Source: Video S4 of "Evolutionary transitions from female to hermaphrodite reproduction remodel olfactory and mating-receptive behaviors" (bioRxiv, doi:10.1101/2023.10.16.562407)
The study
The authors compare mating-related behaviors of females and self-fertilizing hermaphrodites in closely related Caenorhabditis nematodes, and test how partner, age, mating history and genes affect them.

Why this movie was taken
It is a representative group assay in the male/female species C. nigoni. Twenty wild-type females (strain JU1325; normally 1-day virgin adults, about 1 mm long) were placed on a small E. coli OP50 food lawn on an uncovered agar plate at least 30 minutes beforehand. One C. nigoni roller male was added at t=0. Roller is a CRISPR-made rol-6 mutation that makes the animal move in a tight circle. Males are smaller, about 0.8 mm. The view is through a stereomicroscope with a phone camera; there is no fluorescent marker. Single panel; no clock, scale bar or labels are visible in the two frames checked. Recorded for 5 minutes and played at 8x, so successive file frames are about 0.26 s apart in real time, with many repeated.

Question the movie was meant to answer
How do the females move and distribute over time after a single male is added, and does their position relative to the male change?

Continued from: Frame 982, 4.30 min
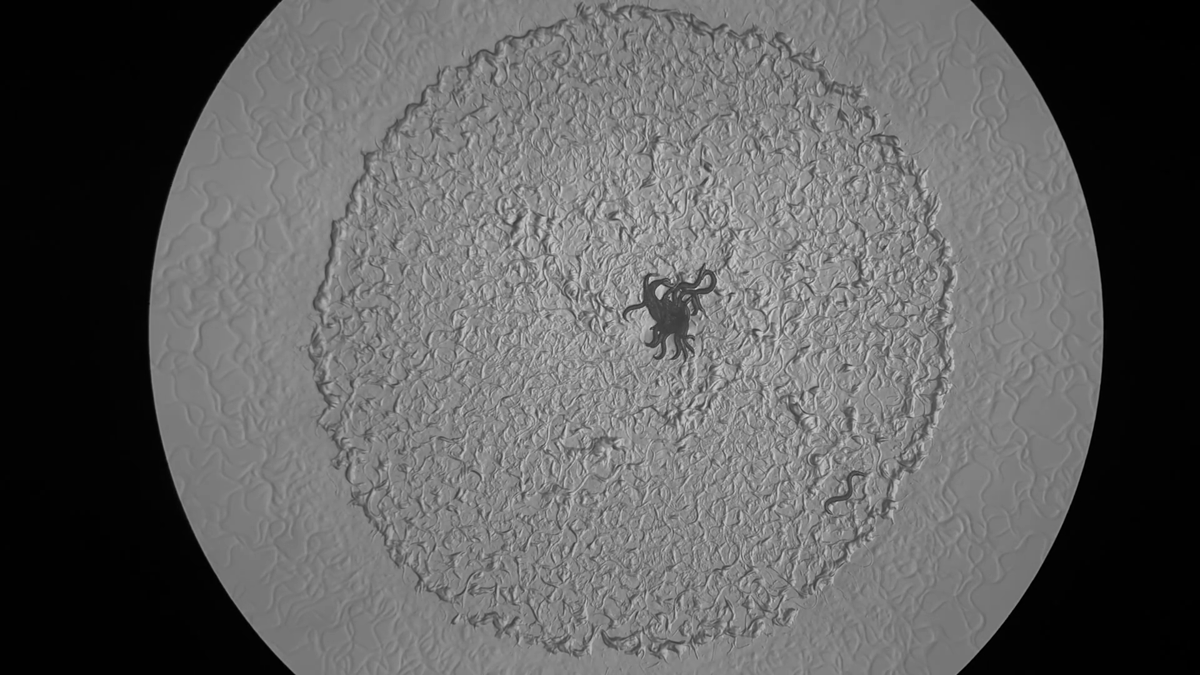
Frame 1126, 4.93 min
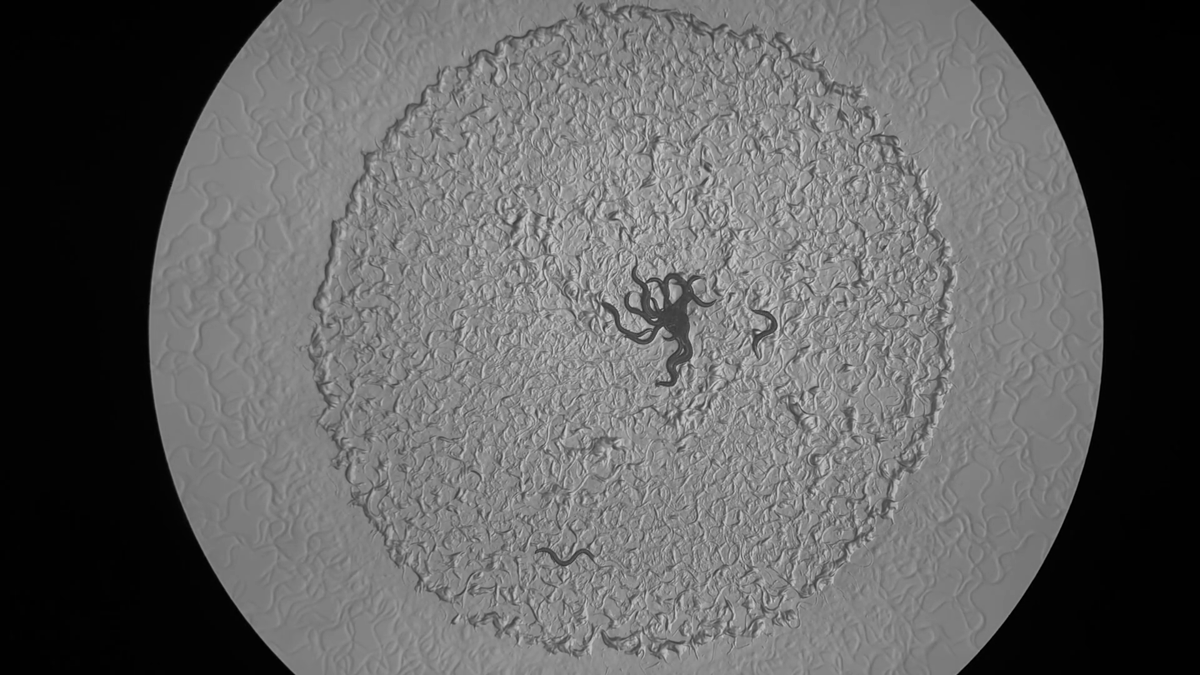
The knot keeps most of its members but loosens, as females stray from it and are recaptured or turn nearby. One female works out through the upper left flank by 4.51 min. Instead of dispersing, she turns and is running down beside the knot within about half a body length by 4.62 min, then has apparently rejoined its left side by 4.72 min. A full exit and return supports active reorientation in a local cue, probably from the male. By 4.93 min, another female is free on the opposite side, already sharply bent.

The remaining occupants splay into open loops around a smaller core, so the outline enclosing the knot is about half as large again as at 4.25 min. Waning attraction, shifting of the male or jostling could explain this; he and any mating stay hidden.

The rim female steps off the food, coils tightly and re-enters, then runs along the lower lawn without approaching, so food-edge avoidance probably caused her turn. With two loose females, the knot could hold up to nineteen animals, still where the male was first seen.

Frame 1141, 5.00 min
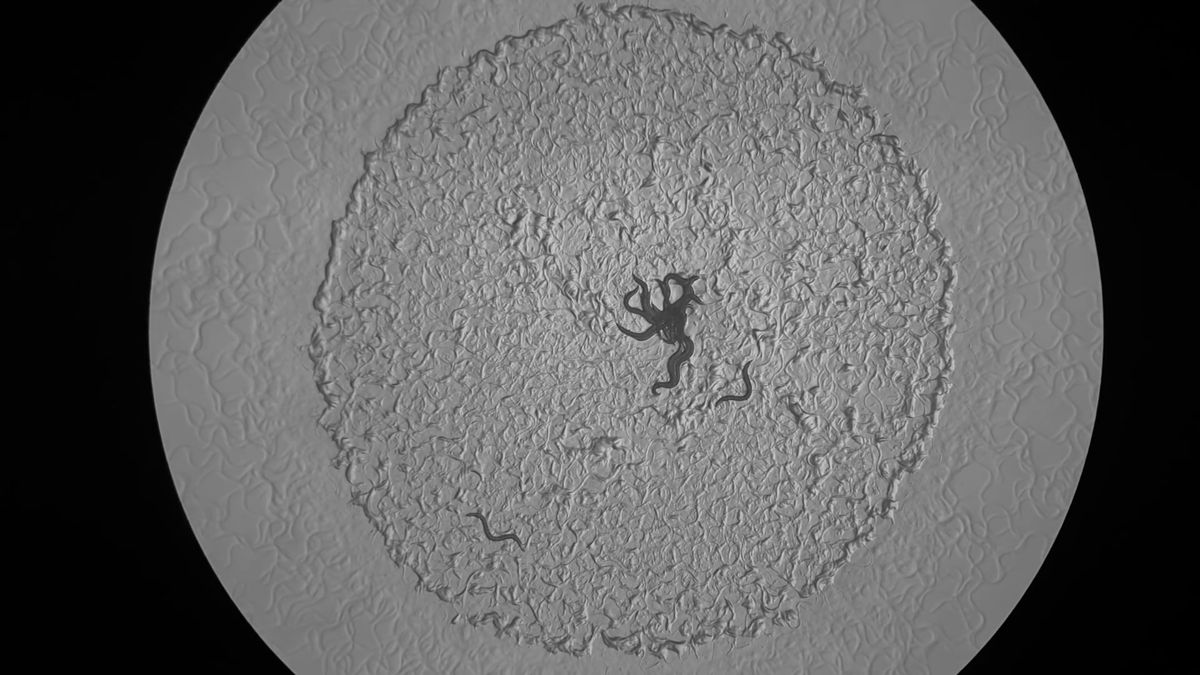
The knot draws in only slightly as the assay ends. Over about four seconds, occupants extended to the left, top and right pull in some of their exposed length, so the outline enclosing the knot shrinks by about an eighth; the lower bundle instead reaches a little farther and hooks its tip. The knot is still about a third more spread than at 4.25 min, so these seconds cannot tell whether the earlier loosening is reversing or continuing. No animal leaves, and the knot could still hold up to nineteen.

The female free at its side opens from her bend, runs past the flank, then curves her leading end beneath the knot. She remains roughly half a body length away, so this resembles the circling of earlier females that rejoined, probably guided by a local male cue, but her return is not seen.

The other loose female travels about a body length along the lower lawn without approaching. Across five minutes, most females travelled to a nearly stationary site where the male was first seen, supporting female attraction plus retention. This movie lacks a male-free control, and he and any mating remain hidden.

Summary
In *C. nigoni*, females need a male to fertilize their eggs, and *rol-6* keeps this male circling nearly in place, so any gathering depends on the females travelling. At 0.00 min they are dispersed, many along the lawn rim, and only about a tenth of the visible worm area lies within 1.5 body lengths of his spot. The nearest female turns, reaches the male by about 0.32 min and stays in prolonged contact. By 1.37 min five or more form a knot around his position (about half of the visible worm area), and recruitment quickens around 1.6–1.8 min, with entries from several sides. Some females cross about four body lengths of lawn to join (2.21 and 2.87 min). Females that overshoot often back up, bend and return, even after leaving completely (3.78–4.25 and 4.51–4.72 min), so retention probably depends on repeated reorientation to a local cue, chemical or tactile. By subtraction, the knot could hold up to twenty of twenty-one animals at 4.25 min. It spreads and loses one female by 4.93 min, then contracts only slightly by 5.00 min, possibly holding nineteen. The male is hidden from about 1.37 min, and mating is never resolved.

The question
The movie answers the question clearly for movement and distribution: females go from scattered (0.00 min) to a growing knot (1.37 and 1.79 min), then a dense, persistent cluster (3.67 and 5.00 min) whose center shifts by less than half a body length. Their position relative to the male changes from mostly distant to mostly close or touching, assuming he stays where he was last identified. The cause is answered only partly. Inward runs, late turns and returns support attraction plus retention, and in the related *C. remanei* males make a volatile compound that attracts females [PMC12458352], but here no cue is measured, there is no male-free control, and a disturbed lawn patch sits at the same spot. Knot sizes are upper limits, since animals may lie outside the field.

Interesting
1. Females that stray from the knot often reverse or bend sharply and return. One left completely near 3.78 min, overshot again below, and rejoined by 4.25 min; another left and returned at 4.51–4.72 min; one that left near 4.88 min had not rejoined at the end. A falling male cue could trigger this. The behavior is clear, the trigger uncertain. Tracking turns around confined males, male-conditioned spots and blank spots would test it.

2. Loose females usually part after touching each other (1.49, 2.00 and 2.64 min), yet the knot persists. The male may be the main glue, but crowding, low oxygen or the disturbed patch could add to it. Confidence is moderate. Remove the male from a formed knot, vary oxygen, and disturb the lawn without adding a male.

3. Females differ: some near the rim pass by or ignore the knot even late (3.53, 4.25 and 5.00 min). They could differ in receptivity or cue exposure, or the knot could screen the male's cue. Confidence is low, because identities are not tracked throughout. Mark individuals and retest each alone with a fresh male at fixed distances.

